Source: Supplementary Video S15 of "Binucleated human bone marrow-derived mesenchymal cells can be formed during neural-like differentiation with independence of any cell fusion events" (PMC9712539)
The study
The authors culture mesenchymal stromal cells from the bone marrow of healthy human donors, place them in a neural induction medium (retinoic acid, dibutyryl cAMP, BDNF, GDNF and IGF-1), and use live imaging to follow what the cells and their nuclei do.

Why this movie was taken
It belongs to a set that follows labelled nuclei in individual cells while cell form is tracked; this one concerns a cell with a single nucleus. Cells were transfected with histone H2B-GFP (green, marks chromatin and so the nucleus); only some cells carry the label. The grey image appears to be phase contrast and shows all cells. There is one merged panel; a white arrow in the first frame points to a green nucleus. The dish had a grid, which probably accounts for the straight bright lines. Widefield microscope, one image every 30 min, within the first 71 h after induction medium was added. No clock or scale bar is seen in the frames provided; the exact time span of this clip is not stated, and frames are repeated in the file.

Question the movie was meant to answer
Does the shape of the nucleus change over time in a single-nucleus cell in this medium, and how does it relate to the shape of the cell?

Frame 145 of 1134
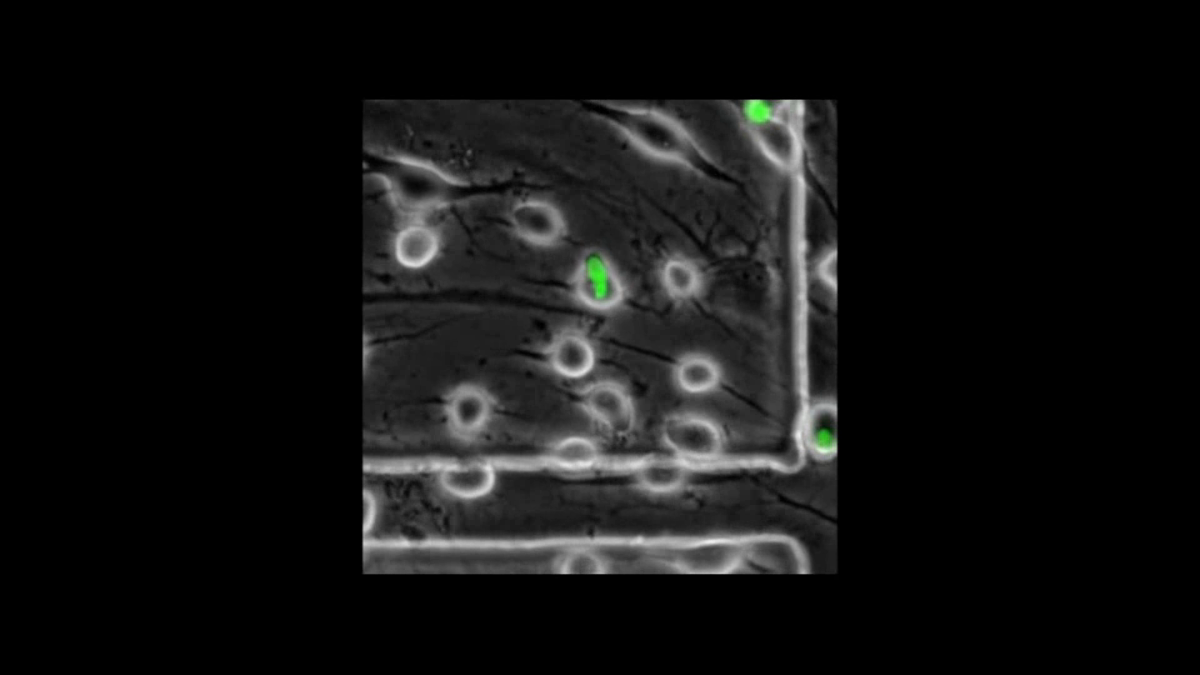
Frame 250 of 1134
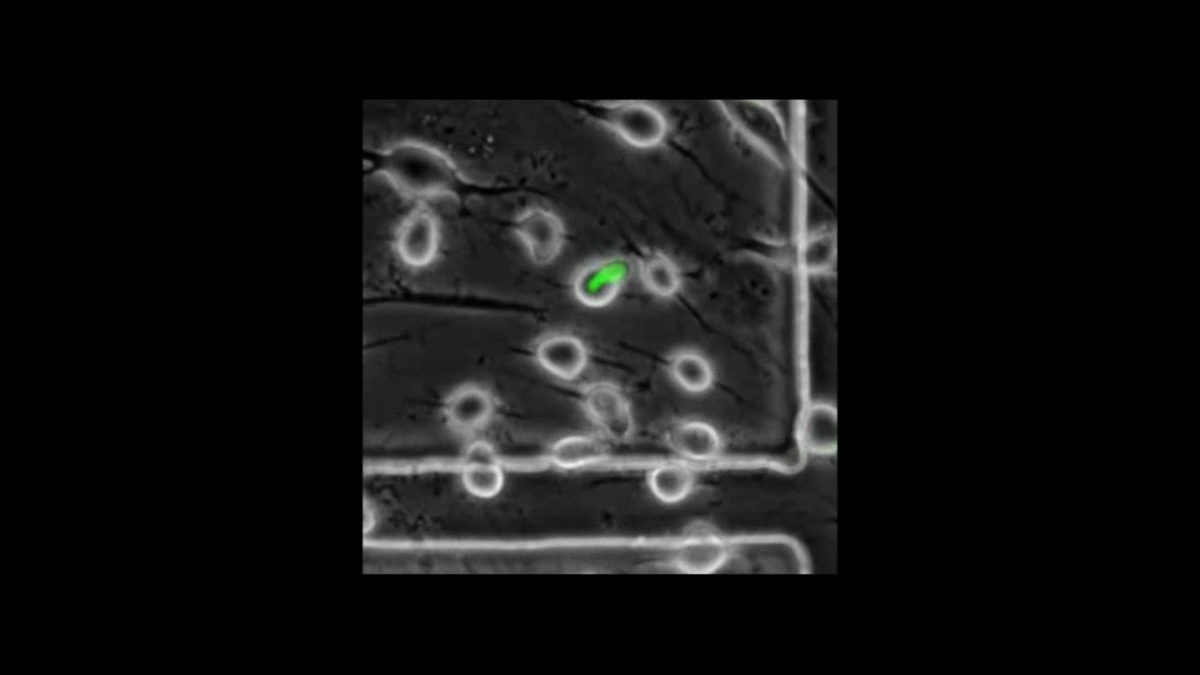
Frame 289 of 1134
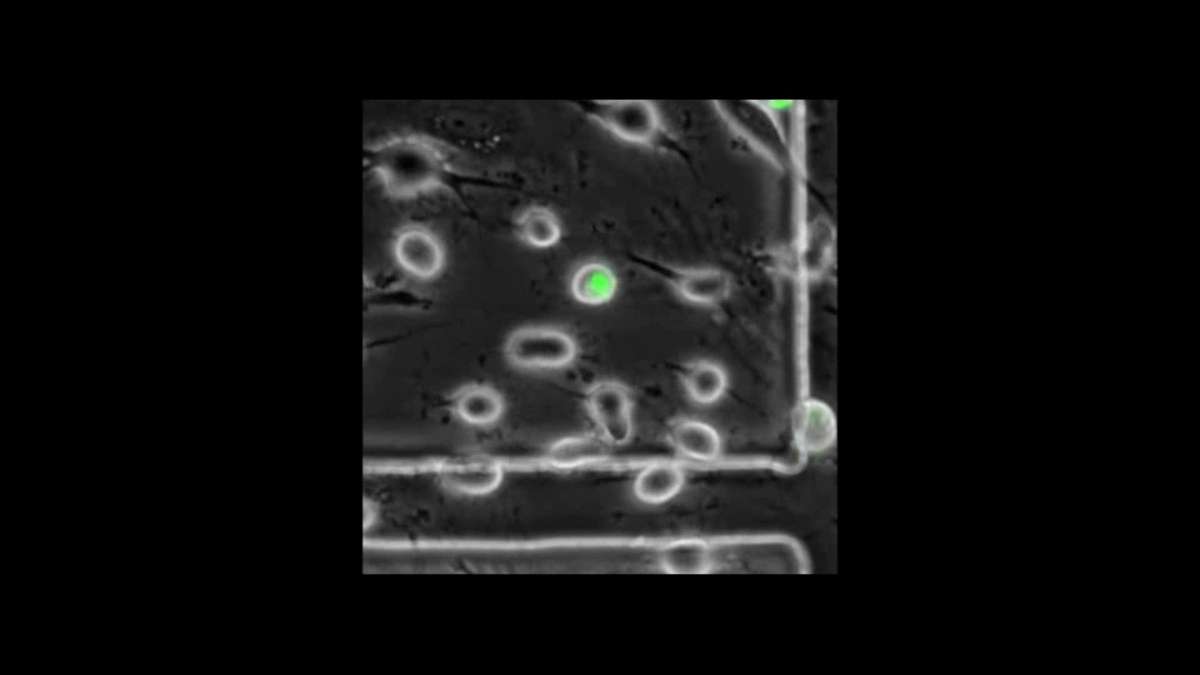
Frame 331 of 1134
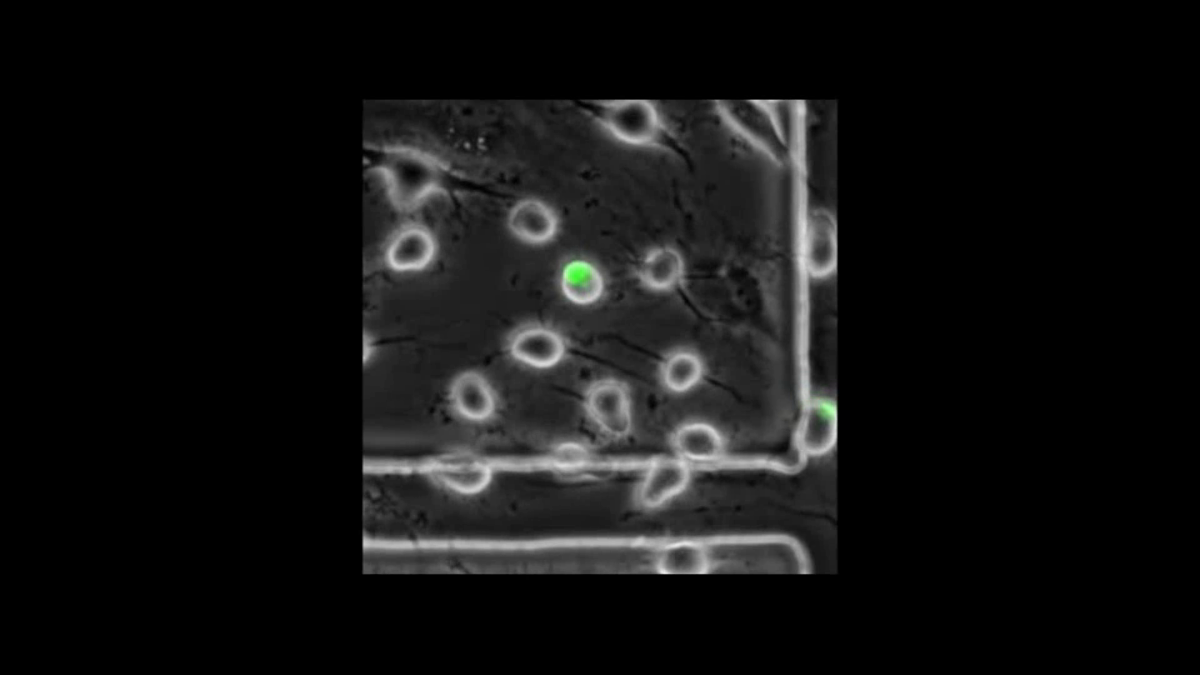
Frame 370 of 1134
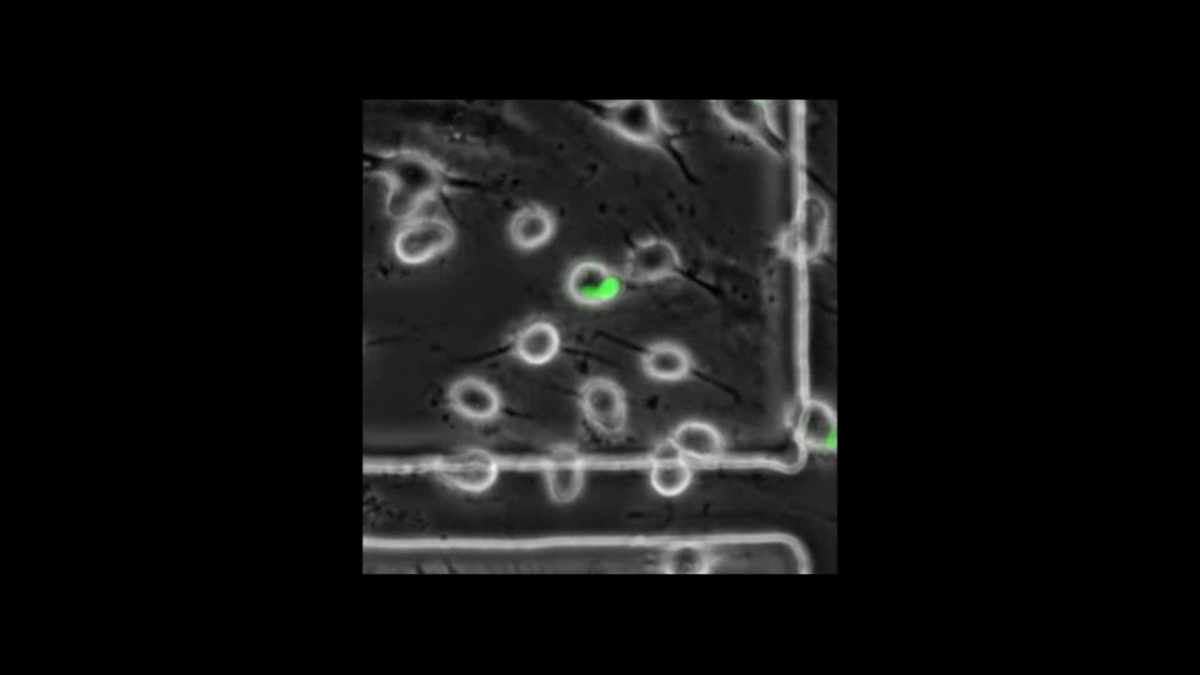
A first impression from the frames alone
The same broad-lobe, narrow-tail form returns after each apparently compact phase. Seen: a waisted or club nucleus (145-258) looks like a disc (289), then a club (323), compact (331-355), a club (370), a crescent and disc (387-427), and a club again (452-484). Each time there is one broad lobe outside and one thin tail inside. Inference: if the lobes were made anew by cell forces, their proportions should vary. Recurrence suggests a lasting weak zone or constriction in the lamina or chromatin, or a stable perinuclear structure that always indents the same place. Some 'discs' may be the same club seen end-on, which would make the waist continuous from about frame 145 to the spread stage.

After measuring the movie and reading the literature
Club-shaped nucleus returns, but finally with changed proportions
In one rounded human stromal cell the nucleus went from club to disc and back three times; one return looked much the same, one was mixed and one was clearly different, so the movie does not show a fixed weak spot being re-used.

Two needed tests could not be run: following one pole of the nucleus through a disc (images are 30 min apart), and seeing depth. Cause is therefore untested, and all that follows concerns one nucleus, with one weaker event in S7.

The alternation is real. After removing repeated frames, the images show a tapering club for about ten hours, a disc, a club, discs, a bent club, a crescent, another disc, and a club that persists as the cell spreads. The broad end usually lies in a side protrusion, judged by eye; image 45 is an exception.

Does the same form return? Of three returns, the first is close to the original, the second is mixed, and the third is clearly different. Width ratio runs 1.4, 1.5, 1.5, 2.3; the tail's share of label 0.35, 0.33, 0.32, 0.23; and the tail changes from brighter to dimmer than the broad lobe. Early and late clubs separate in tail share, brightness ratio and broad-lobe width, but tail width overlaps. A measurable waist occurs in 1 of 41 elongated images, against 20 of 27 in lobed S9 and 10 of 13 in S16; at a stricter threshold S9 gives only 4 of 10, and a one-sided notch can be missed.

The discs are undecided. Softer edges and less total light suggest depth, and the near-match of the first return favours a club merely seen end-on. Yet the discs are larger than a simple end-on model allows and lack its bright core; a sphere fits better but also fails. Clipping and display scaling limit both.

My best account, at about 55%, is a soft nucleus shaped by where the protrusion forms and by its recent history. The tail direction changes by about 140 degrees across the first disc as the protrusion changes side, and the club fades over about 15 hours in the spread cell. Irreversible shaping by moving cell boundaries is already proposed. Across other movies, 1 of 4 nuclei (S7) loses and regains a club; S8 does not form one, and S9 and S16 keep true lobes.

The source paper describes switching nuclear forms and the return to an ellipse in this movie; Fig. S7a, which shows it, could not be opened. The authors' 2024 paper describes 'tailed' nuclei whose tails change shape and appear in different focal planes. The phenomenon is known. A shift of label into the protruding lobe, seen in 3 of 4 nuclei measured, may be a swap of ends, clipping or a by-product of shape.

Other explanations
Percentages overlap because discs may differ in kind.
1. Fixed weak zone or constriction in lamina or chromatin (about 15%). For: return 1 nearly matches the first club; S9 and S16 keep a neck for hours. Against: almost no measurable neck in S15; return 3 differs. The needed test, following the same pole and neck through a disc, cannot be run at 30 min spacing.
2. Club kept throughout, discs are end-on views (about 40% for most discs). For: return 1 matches; edges are softer; i42 is layered; S7 i45-47 shows a bright core over a dim disc; the 2024 paper reports tails in different z-planes. Against: a simple model predicts end-on discs of about 100-180 px² with a very bright core, not the 327-427 px² seen.
3. True rounding and remaking (about 35% for at least one disc). For: an equal-volume sphere fits the area better. Against: its predicted area (240-270 px²) is also too small, its core too bright, and light is missing. Clipping and unknown display scaling leave 2 and 3 undecided; z-stacks are needed.
4. Stable perinuclear body always indenting one place (about 5%): nothing here tests it.
5. Segmentation or video artefact as the whole cause (under 3%): repeats removed, two thresholds agree, club totals steady at 76-84.

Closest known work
Nearest: PMC10848534 (opened), the follow-up to the source paper. hBM-MSC intermediate cells have tail-less, tailed and lobed nuclei; tails form in a remodelling of about 5 h, can switch shape and size, and appear to move in different z-planes; lobed nuclei can become tailed. Same: a broad body with one tail that changes as it moves, and out-of-plane views. Left over: measured proportions across three returns in one nucleus, which is a detail and not a new phenomenon.
PMC8730821 (opened): nucleus irreversibly shaped by cell-boundary motion; hourglass nuclei mirror hourglass cells. Same principle, not these cells.
PMC6779744 (opened): irregular, wrinkled MSC lamina controlled by lamin A/C; no cycling club.
PMC4328143 (abstract only): stable-bleb cells with balloon-like shape; the abstract text shown does not mention the nucleus.
PMC6627020 (abstract only): nuclear deformation and recoil in pores.

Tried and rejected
Inpainting clipped pixels gave no change, so lost light was not restored. The distance-transform midline gave unstable necks and was replaced by an axis profile checked on lobed nuclei. The end-on versus sphere model: neither fits. Registering neck position across cycles could not be done, as almost no neck was measured. Other labelled nuclei in S15 lie at the field edge and were not measured.

